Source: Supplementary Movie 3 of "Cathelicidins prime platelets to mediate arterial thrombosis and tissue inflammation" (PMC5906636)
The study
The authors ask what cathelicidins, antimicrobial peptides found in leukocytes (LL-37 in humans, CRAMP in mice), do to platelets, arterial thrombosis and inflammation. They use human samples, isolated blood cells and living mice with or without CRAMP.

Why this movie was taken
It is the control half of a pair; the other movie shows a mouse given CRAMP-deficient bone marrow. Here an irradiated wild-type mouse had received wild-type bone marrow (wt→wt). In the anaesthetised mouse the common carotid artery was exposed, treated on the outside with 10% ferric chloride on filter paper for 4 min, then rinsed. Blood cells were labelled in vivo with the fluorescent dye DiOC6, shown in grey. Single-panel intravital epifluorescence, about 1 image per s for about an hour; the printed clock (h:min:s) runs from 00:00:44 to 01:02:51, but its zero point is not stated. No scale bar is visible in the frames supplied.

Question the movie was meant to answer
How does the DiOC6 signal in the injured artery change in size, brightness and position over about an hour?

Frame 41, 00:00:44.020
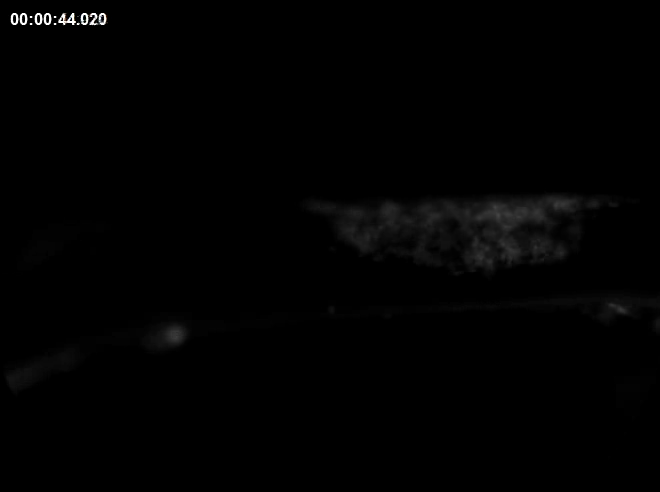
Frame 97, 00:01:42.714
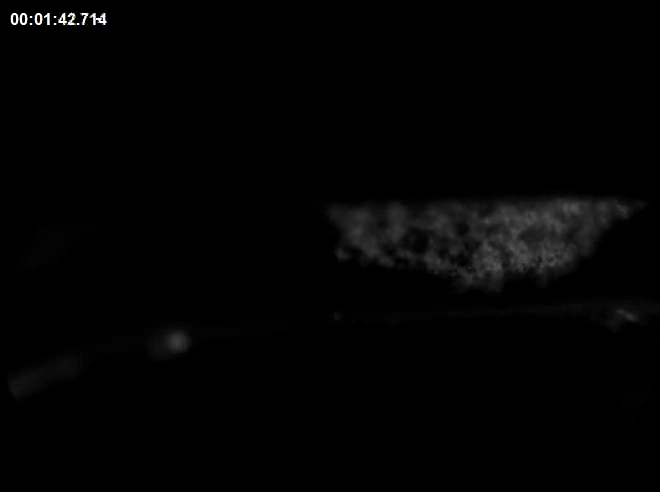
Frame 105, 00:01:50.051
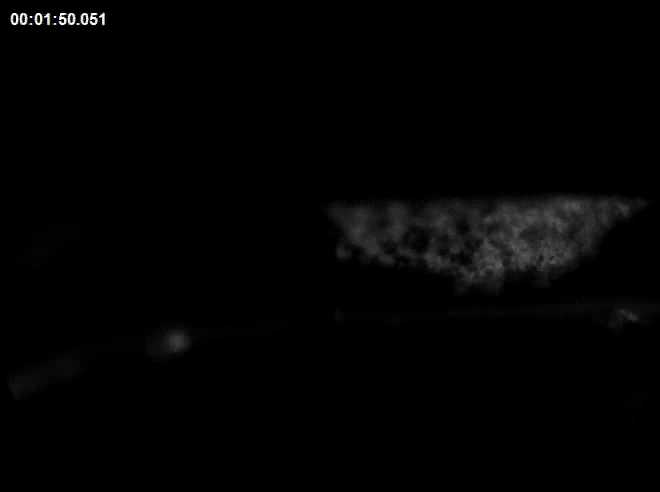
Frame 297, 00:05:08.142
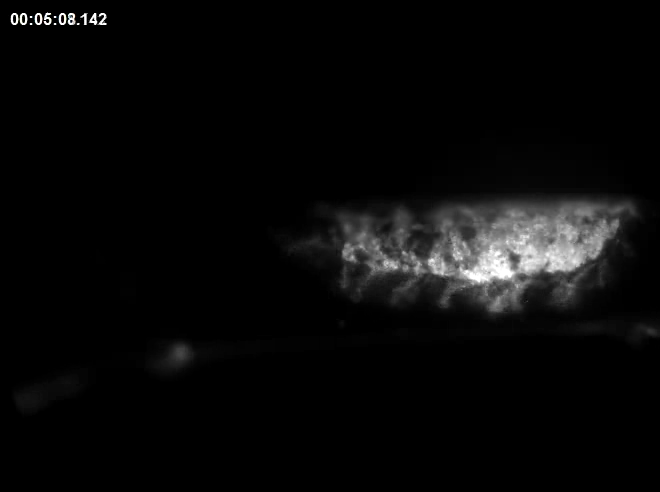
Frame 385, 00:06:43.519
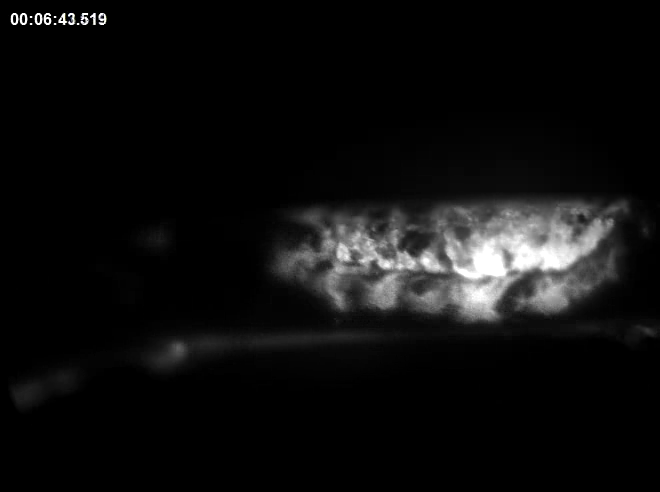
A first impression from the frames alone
Three rounds of overgrowth are each trimmed back to nearly the same core outline. Seen: the cleared states (about 28-32 min, 43-47 min and 57-62 min) show a core of very similar shape on the same wall segment, overlapping the deposit already present at 00:44. Material added beyond it fills the channel for minutes and then goes, in rounds 2 and 3 mostly within a minute or two. Known: platelet plugs elsewhere can have a tightly packed, thrombin-exposed core under a loose, ADP- and thromboxane-dependent shell. Inference: a boundary in bond strength is set early and not moved outward by later recruitment, so the shell is repeatedly discarded and not converted into core. Slow filling with fast loss also looks like a threshold process: narrowing favours retention until rising stress breaks weak bonds. The background predicts none of this cycling.

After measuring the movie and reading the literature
Clot overgrows three times, returning to one core
In one injured mouse artery, material built up beside and beyond a clot three times, each time less than before, and after each loss nearly the same core remained, most of whose edge was already close to its later position about 2.5-4 minutes into the movie.

What is missing comes first. This movie has one dye that labels all blood cells. It holds no measure of flow, fibrin or platelet activation, and lost pieces were not followed. The cause of the cycle is therefore untested.

What is seen is clear. In one ferric chloride-injured carotid, material beside a wall-attached clot rose and fell in three rounds, peaking at about 0.96, 0.86 and 0.40 of core brightness and returning to almost zero. Exposure steps exist but do not match the rounds. Only round 1 clearly filled the channel under the core; rounds 2 and 3 did so partly.

In 3 of 3 rounds a similar core remained. Registered cleared outlines overlap at 0.88-0.93 with lower edges 2-3 px apart, slightly worse than repeats within one cleared state; overgrown outlines overlap at 0.52-0.74. The reader's refutation test fails. Against a perfectly fixed edge, the left end retreated about 10-20 px, and the fit can hide up to 4% scale change.

Was the edge set early? Left and middle parts of the late pocket pattern can be found at 2.5-5 min at one offset; the right part cannot, whole early outlines did not register well, and the margin over chance is modest. In those coordinates the edge at 2:34 lay 2-15 px from its later position, having moved outward by a mean of 5-10 px on a core about 80 px thick, while a larger overgrowth at 6 min was lost. So most, not all, of the core was in place before the first large overgrowth. Continuity with the 00:44 deposit is not shown.

A firm core under a loose, embolising shell fits best, as inference. The overgrowth rearranges more than the core over a minute in most intervals, but round 3 was nearly static and still was lost. Still blood remains possible for part of it.

Filling is not generally slower than loss, and no single threshold is supported. Vessel movement accompanies the rounds. In falls 2 and 3 material is lost before the wall returns, but in rises 2 and 3 the wall moves first, so tone or pressure may help start a round.

The CRAMP-deficient movie agrees partly: one brief event returns to within 8 px, but its core keeps shrinking. Fig. 2a skips two cleared states and the third overgrowth, and the passages found report only occlusion time, size and duration. Cycling and core-shell confinement are each known. Several rounds over one measured core is a new case, in one mouse.

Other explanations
1. Pressure, vessel tone or anaesthesia drive the cycles (contributor ~30%, main cause ~10%). For: wall and spot positions follow the overgrowth (|r| 0.67-0.86; core regions 0.24-0.74), and in rises 2 and 3 the lower wall reaches half-shift before half-fill (frames 1863 vs 1975; 2724 vs 2766). Against, for clearing: in falls 2 and 3 the overgrowth halves ~95 and ~65 s before the wall returns (2346 vs 2437; 3144 vs 3207). Whole-record best lags are near zero or fill-first (wall -2, spot 0, core -4 images). Round 1 is unclear and the spot there moves the other way. No blood pressure record.
2. Stagnant blood pooled by an obstruction, not thrombus (~20% for most of the overgrowth; higher for the smooth grey left part). For: smooth grey texture on the left; no cell-specific label. Against: granular clumps visible in stills and adjacent-image correlation of 0.89-0.98 in 4 of 5 intervals; still blood could also correlate.
3. Focus, exposure or display (<3% for the cycles): steps exist but do not match the cycles, and core-normalised signal still cycles.
4. Threshold (narrowing favours retention until stress breaks bonds): cannot tell. Rises and falls take similar times in rounds 2-3, and breaks start at different levels (~0.7 and ~0.3 of core). Not a direct test of stress.
5. Fibrinolysis or contraction instead of embolisation: not tested.

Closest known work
Nearest, opened: PMC13004377, a model with review of arterial thrombi: confined core, shell that grows then shrinks, residual thrombus, and, from earlier work, flow-mediated removal of the outer part leaving a core of low adhesivity. Same: confined core, lost shell, FeCl3 carotid modelled. Differs: one growth-and-shrinkage course in the passages read.
PMC13375435 (opened): Folts model, plugs forming and embolising every few minutes over a narrowed site. Same: cycling. Differs: flow readings in dogs with an imposed stenosis; no outline of what remains.
PMC3681659 (opened): fibrin cap limits growth of a stabilised thrombus. Differs: small laser thrombi, no cycling.
PMC5576334 (opened): FeCl3 carotid; loose thrombi wash away in integrin-mutant mice, not in wild type. Differs: here the loss is in a wild-type chimera.
PMC3591806 (Stalker 2013): not available. PMC8745592: abstract only.
Left as new: several overgrowth rounds followed in one carotid with the remaining outline measured after each.

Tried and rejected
Affine registration of early frames gave cc 0.4-0.5, often with implausible scales (0.89-0.93), so patch translation was used instead; its null is whole-template flips only. Unregistered thickness and wall-gap measures were unstable because the lower wall is faint and the upper edge blooms. One half-edge value at frame 3501 (289 at x=510) looks like an internal dark gap and was not used. Cycle ordering by half-times gives opposite orders in rises and falls. 'Slow fill, fast loss' was tested and not supported. My first version said the early edge was within 0-11 px and that the channel filled three times; rechecking checks gave up to 15 px and full filling in round 1 only.

